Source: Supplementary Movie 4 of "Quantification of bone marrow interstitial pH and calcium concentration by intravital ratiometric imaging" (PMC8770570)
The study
The authors use two-photon microscopy through the skull bone (calvarium) of living, anaesthetised mice to measure pH and extracellular calcium in the bone marrow, using pairs of fluorescence signals compared as ratios.

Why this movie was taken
It is a control for the calcium measurement. Two cell-impermeable dyes are given into the circulation and label blood vessels and the space between marrow cells: Rhod-5N (red, brighter when calcium is higher) and Alexa Fluor 488 (green, a reference dye used to pair with it). Autofluorescent cells also appear green; bone, seen by second harmonic generation, is described as white. Calcein Blue, a calcium chelator, is injected during filming. One panel shows a single image plane, described as real-time video at 30 frames per second; the time of injection is not stated and no clock is printed. Scale bar about 100 µm.

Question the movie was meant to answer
Do the red and green signals change when the chelator is given, and if so how, where and how fast?

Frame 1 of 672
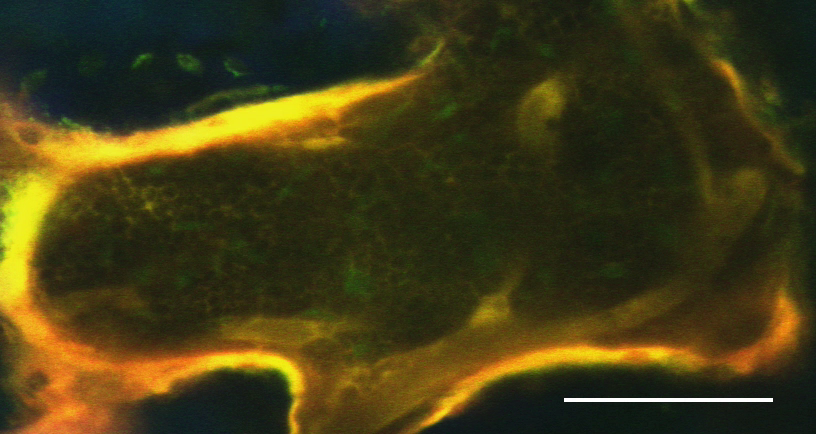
This is a living marrow cavity in the mouse skull, where blood-forming cells are packed between thin-walled sinusoids and enclosed by bone. Marrow sinusoids are known to be leaky, so small molecules pass readily from plasma into the fluid between cells. Here both dyes outline dark, dye-excluding cell bodies as a fine mesh, showing that they have reached this interstitial space. The broader, smoother bands crossing the marrow are probably sinusoids, and the scattered cells with mainly green-channel signal are probably autofluorescent. Small bodies in the surrounding bone may be osteocytes in their lacunae.

Both dyes are strongest along the bone surfaces. This rim could be endosteal vessels, dye-filled fluid or dye retained at the mineral surface, and brightness alone does not mean high calcium, because dye amount also matters. The Rhod-5N to Alexa Fluor 488 balance varies along it, but parts look near saturation.

Blood and bone normally hold extracellular free calcium near a millimolar. Calcein Blue should bind some of it, so Rhod-5N should dim while Alexa Fluor 488 holds steady; a fall in both would suggest dye loss or movement out of focus. With no injection time given, I take this frame as the provisional baseline.

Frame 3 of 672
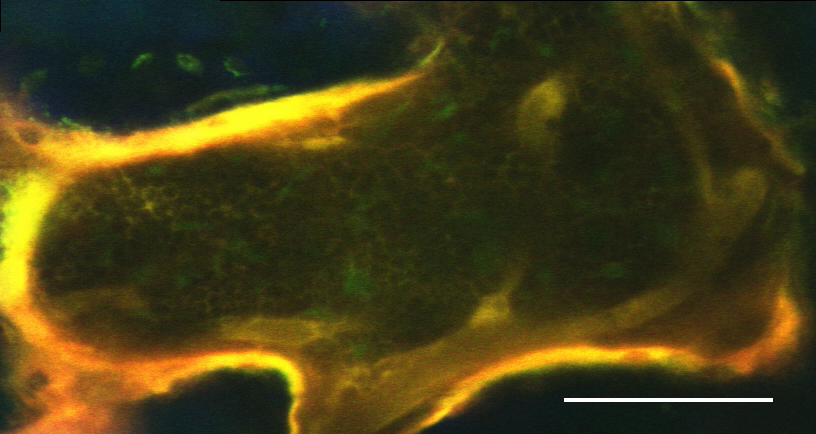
The marrow shows no response to the chelator over these two frames, about 0.07 s if playback is real time. The dark cell bodies, the dye-filled mesh between them and the probable sinusoids all keep their places and their balance of Rhod-5N to Alexa Fluor 488. The endosteal rim looks marginally brighter, but both dyes rise together, and where the rim is near saturation its ratio cannot be trusted. A calcium change should move Rhod-5N alone, so this is probably frame-to-frame variation in detection or averaging rather than physiology.

The stillness is useful as a reference: the focal plane is holding, so a later fall in Rhod-5N relative to Alexa Fluor 488 would be harder to blame on movement. It does not show whether Calcein Blue has been injected yet, since an injected chelator would probably need seconds to circulate, leave the sinusoids and reach the fluid between the cells.

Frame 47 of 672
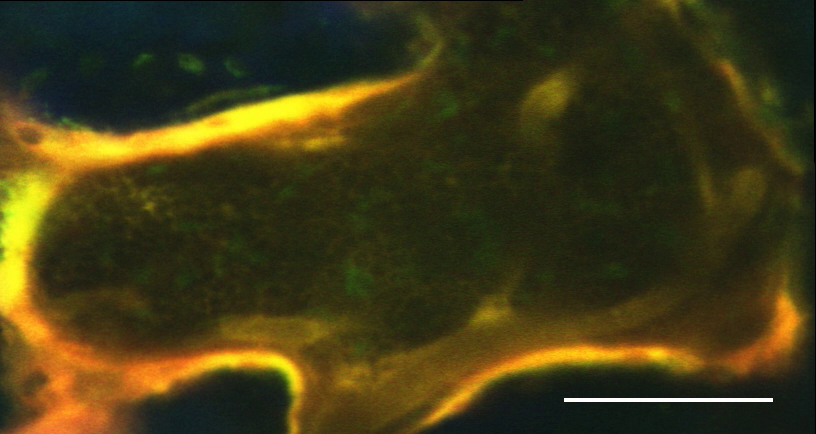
The marrow has probably moved slightly in depth, with no clear calcium response over these roughly 1.5 s. The mesh of interstitial dye around the cell bodies stays crisp for about the first second, then softens. Over the same stretch the dye-filled vessel profile in the upper marrow loses its rounded, notched outline and becomes a slimmer oval, and the probable sinusoid near the far bone wall fades. A chelator would not reshape vessel profiles, so a slightly different optical slice explains this better. Breathing, slow tissue drift or disturbance during injection could each cause it; these frames cannot separate them.

Rhod-5N and Alexa Fluor 488 dim together in the mesh, and neither the probable sinusoids nor the unsaturated rim shows a clear selective loss of Rhod-5N. This gives no evidence that Calcein Blue has lowered free calcium here. My earlier statement that the focal plane was holding applies only to those first frames, so later dimming must be checked against movement.

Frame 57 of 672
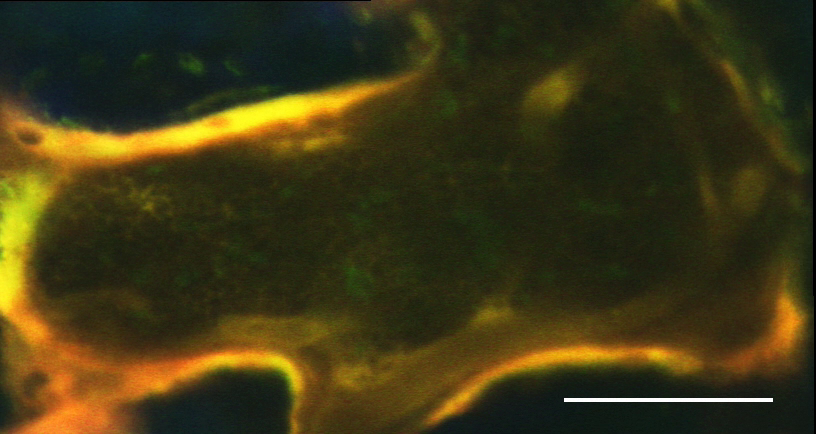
The marrow probably continues its slight depth shift over this third of a second, and no chelator response can yet be separated from it. The dye-filled vessel profiles, the mesh between cells and the small bodies in bone, probably osteocytes, all soften or fade. Calcium binding should not dim autofluorescent cells, so their fading argues for a changed optical slice or lower detection.

The thick endosteal rim at the closed end of the cavity dims by roughly a fifth, but Rhod-5N and Alexa Fluor 488 fall together and their balance there hardly changes. Its outer edge already favoured Alexa Fluor 488 in the first frames, so that lean becomes easier to see as the bright layer fades, without needing a local fall in calcium. The probable sinusoids and the interstitial mesh, which Calcein Blue arriving in blood should reach early, also hold their balance. Loss of this dye-rich layer from the slice is the simplest reading; a calcium change would have to lower Rhod-5N alone while the structures stayed sharp.

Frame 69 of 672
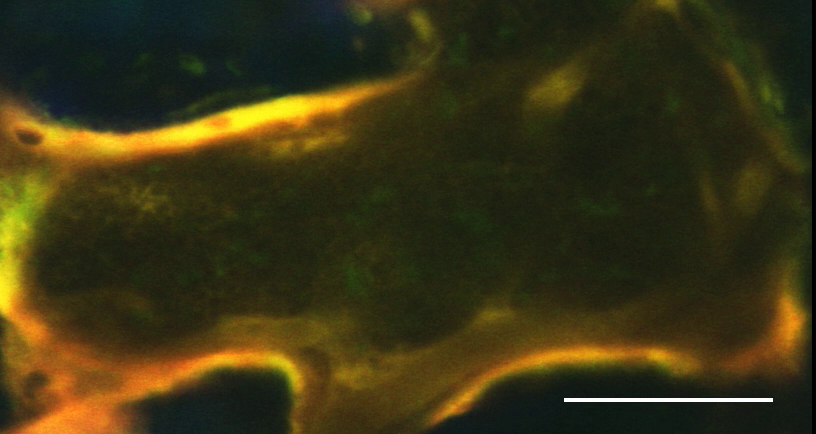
The marrow still shows no chelator response that can be separated from movement over these 0.4 s. The endosteal rim at the closed end of the cavity keeps fading, becoming thinner and patchier, and it continues to lose Alexa Fluor 488 along with Rhod-5N while the tissue slides slightly sideways in the same direction. Movement of this dye-rich layer partly out of the imaged slice explains a shared loss better than calcium binding does.

The rim along the upper bone wall gives no support to a calcium reading either: its balance leans slightly toward Rhod-5N, opposite to what Calcein Blue should cause, though near-saturation makes that lean unreliable. The branched patch of interstitial dye near the closed end keeps its form, and the probable sinusoids hold their balance. If chelator is already in the blood, it has not yet visibly lowered free calcium along the route it should take into the marrow.

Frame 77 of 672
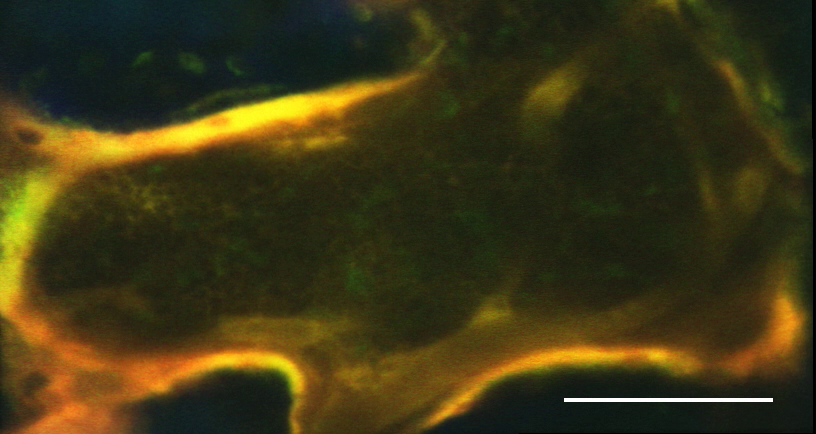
The marrow moves again relative to the imaged slice over this quarter second, mostly in its second half, and still shows no separable chelator response. The endosteal rim at the closed end becomes a broader, more continuous band with a sharper marrow-facing edge. Small bodies in the upper bone, probably osteocytes, become distinct again, while the dark dye-excluding body in the rim's upper corner shrinks and fades. Structures entering and leaving together fit a depth change, probably a partial return toward an earlier slice.

Rhod-5N rises with Alexa Fluor 488 along the inner side of that rim, while its outer upper part comes back leaning a few percent further toward Alexa Fluor 488. Because the lean grows as signal returns, it looks like a property of the tissue entering the slice, such as uneven dye access or retention, more than calcium being removed. The probable sinusoids and interstitial mesh keep their balance. A reversing shift suits breathing or settling after disturbance better than steady drift, but one reversal cannot distinguish them.

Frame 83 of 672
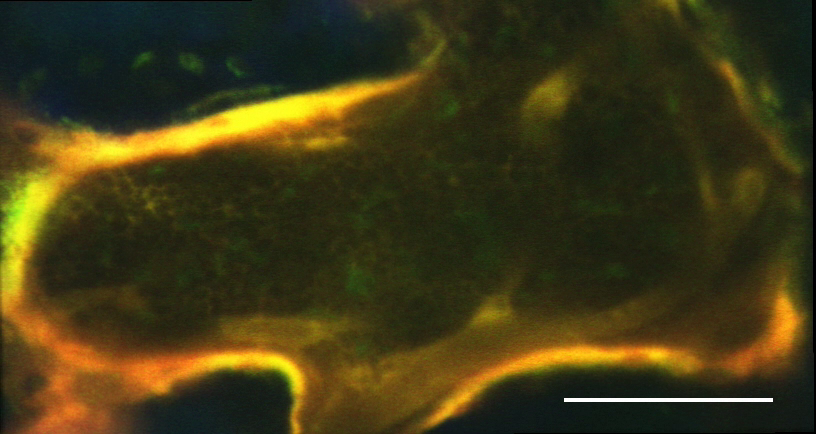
The marrow keeps returning toward its earlier optical slice over these 0.2 s, and the calcium balance still shows no chelator response. The interstitial dye near the closed end resolves again into fine strands around dark cell bodies, and the probable sinusoid beside the far bone wall regains a clearer outline. Meanwhile, the dark dye-excluding bodies in the tissue outside the closed end fade, as expected if they are leaving the slice while other structures enter it.

The endosteal rim at the closed end brightens in both dyes, with Rhod-5N rising alongside Alexa Fluor 488 on its marrow-facing side. Recovery this quick, in step with sharpening, makes the earlier dimming there very unlikely to have been calcium binding. The rim's outer upper part still leans toward Alexa Fluor 488, so that lean probably belongs to the place, perhaps through dye access or retention. The restored mesh gives a better reference for any later selective loss of Rhod-5N.

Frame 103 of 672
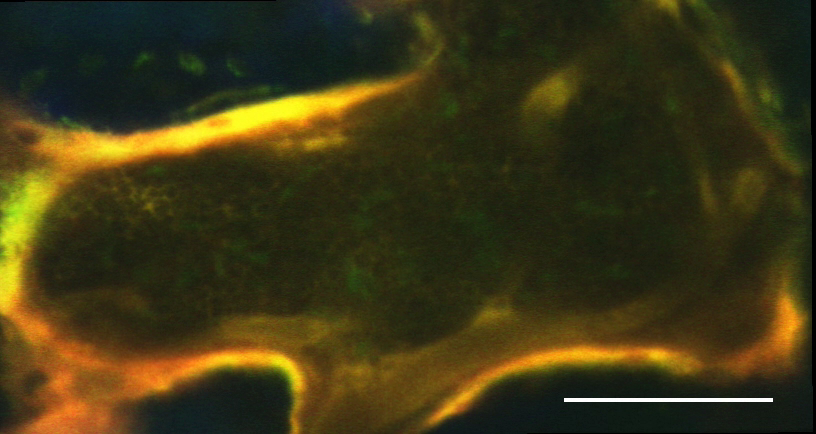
The marrow holds its restored slice for roughly the first half of this 0.7 s, then begins to slip out of it again, with no separable chelator response. The interstitial strands around cell bodies near the closed end are at their clearest midway, then soften. Toward the end, dark dye-excluding bodies reappear in the tissue outside that end, while the probable sinusoid beside the far bone wall becomes fainter. This resembles the earlier fading, so the tissue is probably moving back and forth. Breathing becomes a better candidate than one-way drift, although two excursions do not establish a rhythm.

The endosteal rim at the closed end weakens late in both dyes, and the lean of its outer upper part toward Alexa Fluor 488 eases slightly as it fades. A chelator should deepen that lean, so movement remains the simpler explanation. The mesh and probable sinusoids show no matching selective loss of Rhod-5N, giving no sign yet that Calcein Blue has lowered their free calcium.

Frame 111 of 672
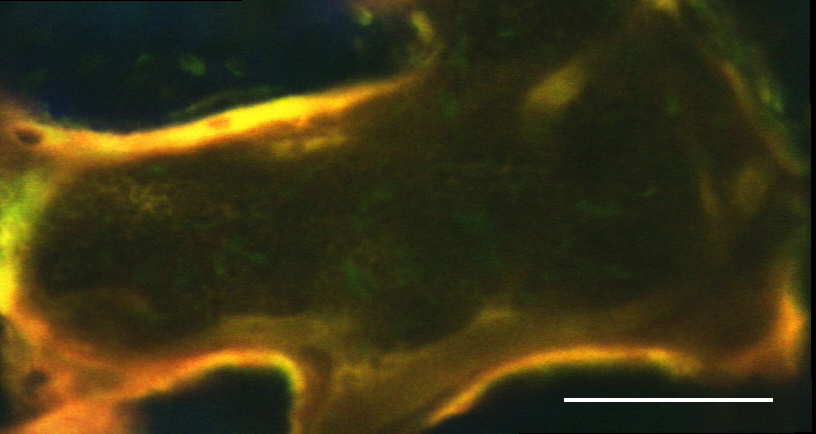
The marrow goes further into its second excursion over this quarter second, steadily rather than in a jump, and still shows no separable chelator response. The same set of structures changes as in the first excursion. The dark dye-excluding body outside the closed end's upper corner becomes larger and sharper, the interstitial strands blur, the probable osteocytes in the upper bone fade, and the vessel profile in the upper marrow slims to a slanted oval. Such a repeat strongly favours tissue moving along the same path.

The endosteal rim at the closed end thins in both dyes as it slides outward. Its upper part still favours Alexa Fluor 488, but less than when the slice was restored, so the lean tracks position. The probable sinusoids keep their balance. If playback is real time, the two excursions start roughly two seconds apart, slow for an anaesthetised mouse's usual breathing, though deep anaesthesia could slow it this much; breathing remains plausible but unproven.

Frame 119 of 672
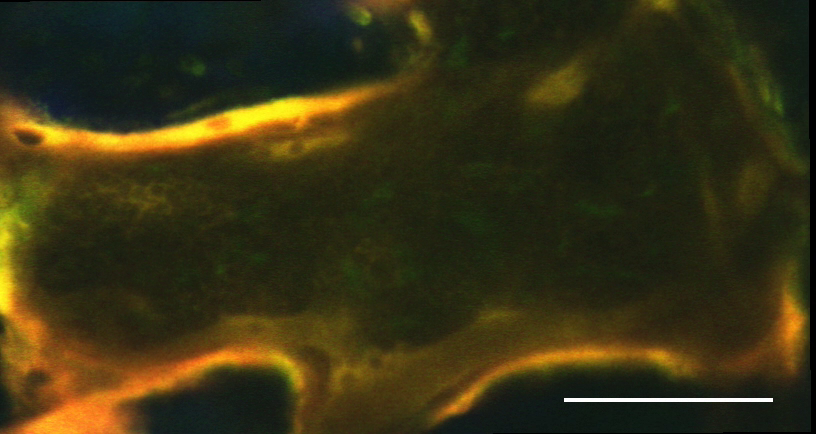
The marrow continues along its second excursion for another quarter second, and no chelator response can be separated from that movement. The rim at the closed end slides farther out and thins in both dyes, steadily through the interval. Its upper part fades without leaning any further toward Alexa Fluor 488, whereas selective calcium binding should have spared the reference dye. The dark dye-excluding body in the corner grows crisper, and the probable osteocytes in the upper bone weaken further.

Small dark bodies become clearer along the edge of the broad dye-filled band near the gap between the lower bone surfaces. These are probably marrow or vessel-wall cells coming into the slice, since they do not appear to migrate there. The interstitial strands near the closed end do not simply keep blurring, as my last note implied: a fine, slightly broader network persists, so the slice is probably crossing neighbouring spaces between cells. The network and probable sinusoids keep their dye balance.

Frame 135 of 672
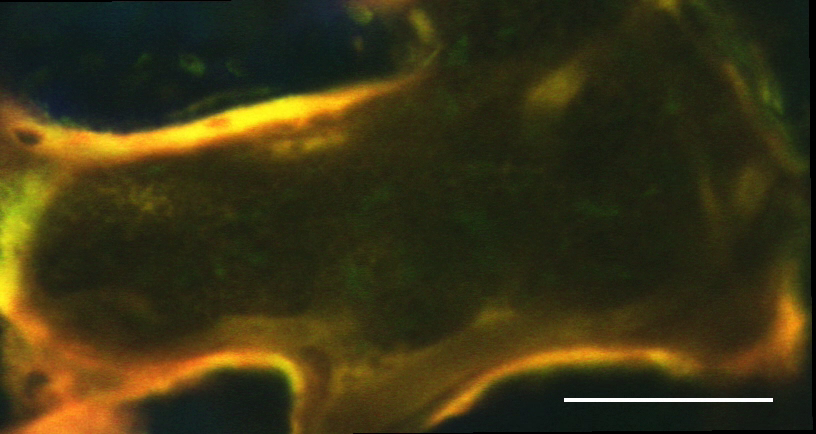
The marrow now reverses out of its second excursion over about half a second, slowly at first and then faster through the second half, again with no separable chelator response. The endosteal rim at the closed end swings back in as a broad, continuous band with a clear marrow-facing edge, small bodies in the upper bone, probably osteocytes, reappear, and the dark dye-excluding body in the corner shrinks. Structures thus come and go much as in the first return, about 1.9 s earlier if playback is real time. This strengthens a rhythmic cause, most likely slow breathing under anaesthesia.

The upper rim regains Rhod-5N and Alexa Fluor 488 almost equally, and a lean toward Alexa Fluor 488 survives only at its outer edge, as a calcium loss confined to movement would not predict. A useful test is whether Rhod-5N keeps pace as the return completes, as it did at the same stage of the first one. The interstitial strands and probable sinusoids keep their balance.

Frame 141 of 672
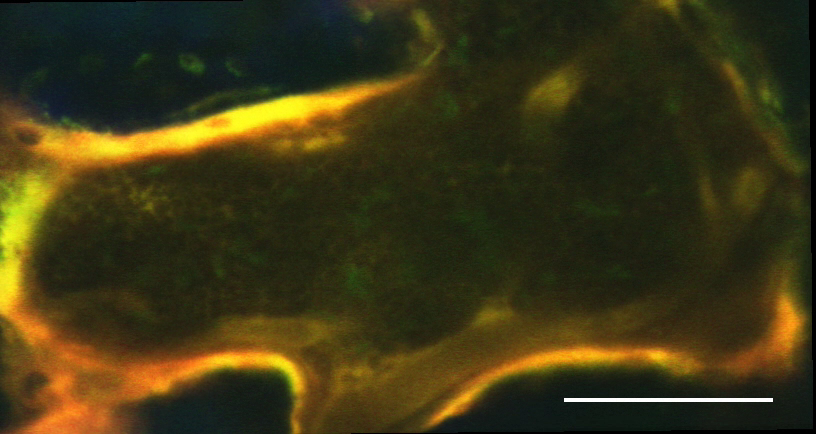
The marrow completes most of its second return over these 0.2 s, again with no separable chelator response. The interstitial strands near the closed end sharpen around dark cell bodies, and the probable osteocytes in the upper bone show crisper outlines. The dark dye-excluding bodies outside the closed end and in the gap between the lower bone surfaces fade, fitting structures swapping places in the slice.

The test I set comes out against local calcium loss: the endosteal rim at the closed end brightens in both dyes, with Rhod-5N keeping pace along its marrow-facing, lower and upper parts. Its outer upper edge still leans toward Alexa Fluor 488, but less than at the same stage of the first return, so no loss is building up there. The probable sinusoids and the mesh keep their balance. Because this stage recurs about 1.9 s after its first appearance, matching stages of the cycle, probably breathing, offer the fairest comparison for detecting Calcein Blue.

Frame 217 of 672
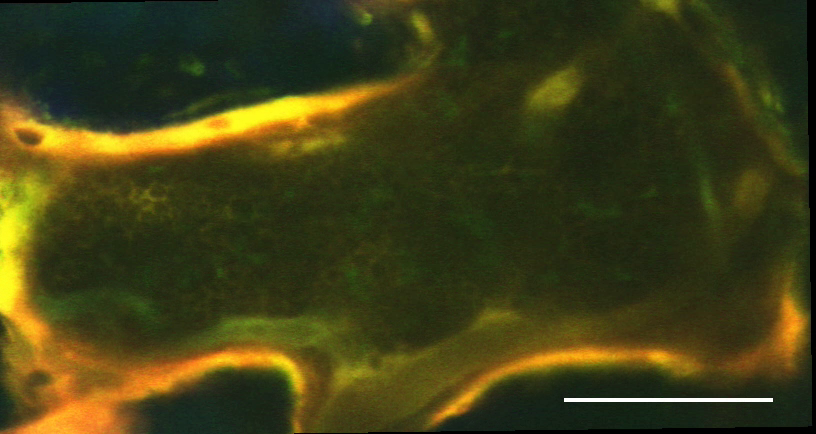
The chelator has now reached the marrow in the blood, because Calcein Blue itself begins to show inside the vessels. Its fluorescence rises in the channel that also carries the bone signal, where the vessels had been dark, first in the curved vessel by the closed end and the vessel along the lower bone at about 1.6 s, then in the thin far vessel, the upper oval profile and the broad band in the gap. This staggered filling from one vessel to the next confirms that these are perfused.

In the same places and order, Rhod-5N falls by roughly a sixth to a fifth within a second while the Alexa Fluor 488 channel holds or rises. Movement cannot be the main cause, because the shift is already visible when the tissue has returned from a third excursion to nearly the same slice as before; a fourth is now under way. The interstitial strands near the closed end and most of the endosteal rim keep their balance, as expected while the chelator is mostly inside vessels.

Free calcium in plasma is therefore probably falling. The rise in the Alexa Fluor 488 channel is probably Calcein Blue spilling into it, so Rhod-5N alone is the safer reading than the balance.

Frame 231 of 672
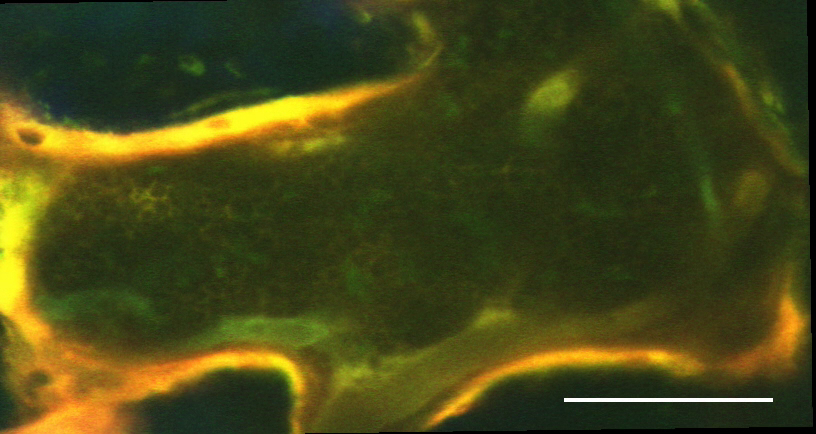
The chelator's filling of the vessels deepens over this half second, while the fluid between marrow cells still lags. Calcein Blue's own signal keeps climbing in the probable sinusoids by the closed end and along the lower bone, and the upper oval profile and the broad band in the gap now follow clearly, all leaning further toward Alexa Fluor 488. Rhod-5N in the curved and lower vessels stays near its new lower level, so most of its fall came in the first second after arrival.

The whole field also brightens evenly in both dye channels, including bone matrix and other places that hold little dye. That is probably stray light or a detector step rather than biology, but it makes the marrow look as if it had all shifted. The vessels gain more than this shared rise, so their change is real. The interstitial strands have only begun to lean, and the rounded body beside the thin far vessel keeps most of its balance, perhaps because it is slowly perfused or is not a vessel.

Plasma free calcium has probably fallen, though chelator fluorescence in the Alexa Fluor 488 channel exaggerates the change in balance.

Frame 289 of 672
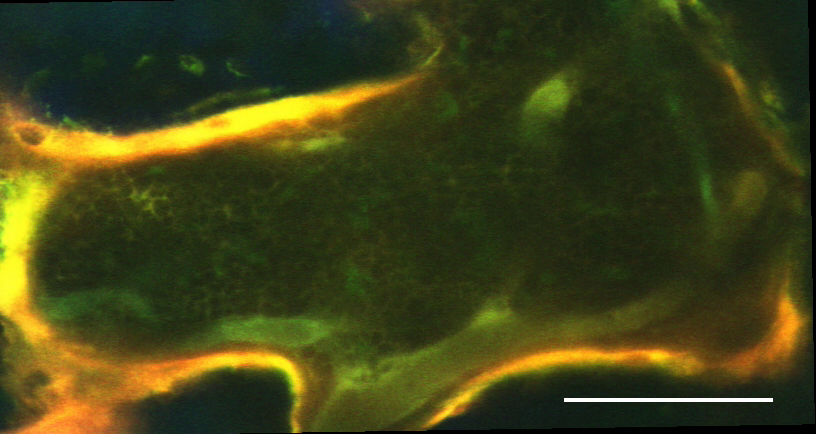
The chelator's effect now spreads into the fluid between marrow cells. Over these 1.9 s the branched interstitial patch and the mesh across the wider marrow shift toward Alexa Fluor 488, and the patch is about halfway to its new balance some 0.8 s into the interval, roughly 1.5 s behind the first vessels. Rhod-5N in the patch falls slightly while Calcein Blue's own signal appears along its branches. Because the lean continues after most of the sharpening, movement explains it poorly; chelator leaking from sinusoids and binding calcium fits better.

The upper oval profile and the broad band in the gap lean further toward Alexa Fluor 488, whereas the curved vessel, already shifted, approaches a plateau. The rounded body beside the thin far vessel only begins to turn, consistent with slower access. The brightening of the whole field drops back and briefly returns, so the comparison rests on structures against their surroundings. Much of the endosteal rim is too near saturation to show whether calcium falls at bone yet.

Only a small depth excursion appears during a full expected cycle, so that rhythm is fading, which weakens ordinary breathing as its sole cause.

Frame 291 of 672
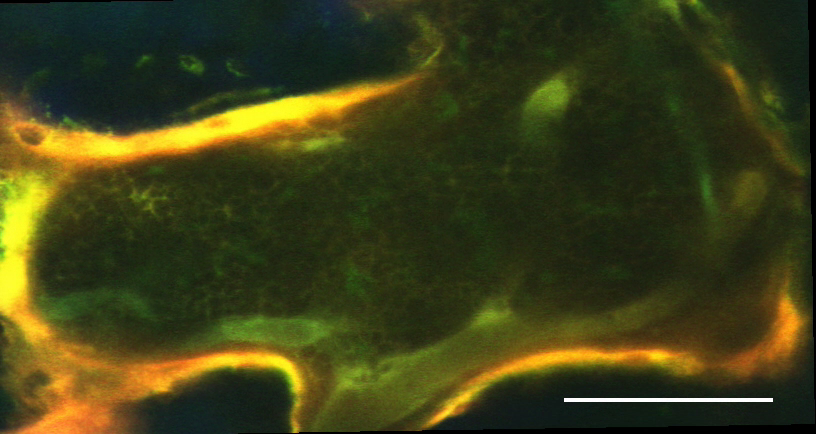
The marrow shows no further chelator response that can be resolved over these two frames, about 0.07 s if playback is real time. The curved sinusoid by the closed end stays shifted toward Alexa Fluor 488, the branched interstitial patch keeps both its form and its lean, and the rounded body beside the thin far vessel has still turned only slightly. Both dye channels dim faintly across the whole field, including bone matrix, as the stray brightening ends; calcium could not change everywhere at once like this.

The unchanged balance fits a gradual process. The earlier shifts built up over tenths of a second to seconds, as expected if Calcein Blue must arrive in blood and then leak between marrow cells. With the tissue nearly motionless, these frames give a fair reference for whether the interstitial lean deepens, though the balance mixes calcium binding with the chelator's own fluorescence.

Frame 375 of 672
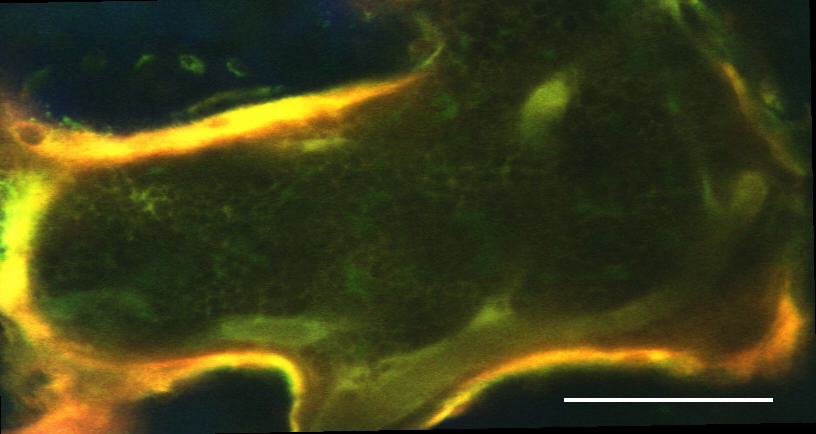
The chelator pulse peaks in the fastest vessels and begins to wash out, while slower spaces are still filling. Over these 2.8 s Calcein Blue's signal in the vessel along the lower bone passes its maximum and declines, its excess in the Alexa Fluor 488 channel falls mostly early, and its Rhod-5N starts to climb back. The curved sinusoid by the closed end holds its shift longer and only begins to turn late. Mixing of a bolus into the circulation would do this.

The interstitial patch shifts further, with Rhod-5N falling slightly more, and settles only about two-thirds of the way through, so the fluid between cells lags the blood by several seconds. The rounded body beside the thin far vessel also completes most of its turn toward Alexa Fluor 488, supporting a slowly perfused vessel. The thin vessel fades late and the upper oval brightens in both dyes, so a slight depth shift probably contributes there.

Along the endosteal rim at the closed end, Calcein Blue's signal rises while Rhod-5N starts to fall and Alexa Fluor 488 does not, a first sign that the chelator is reaching the bone surface.

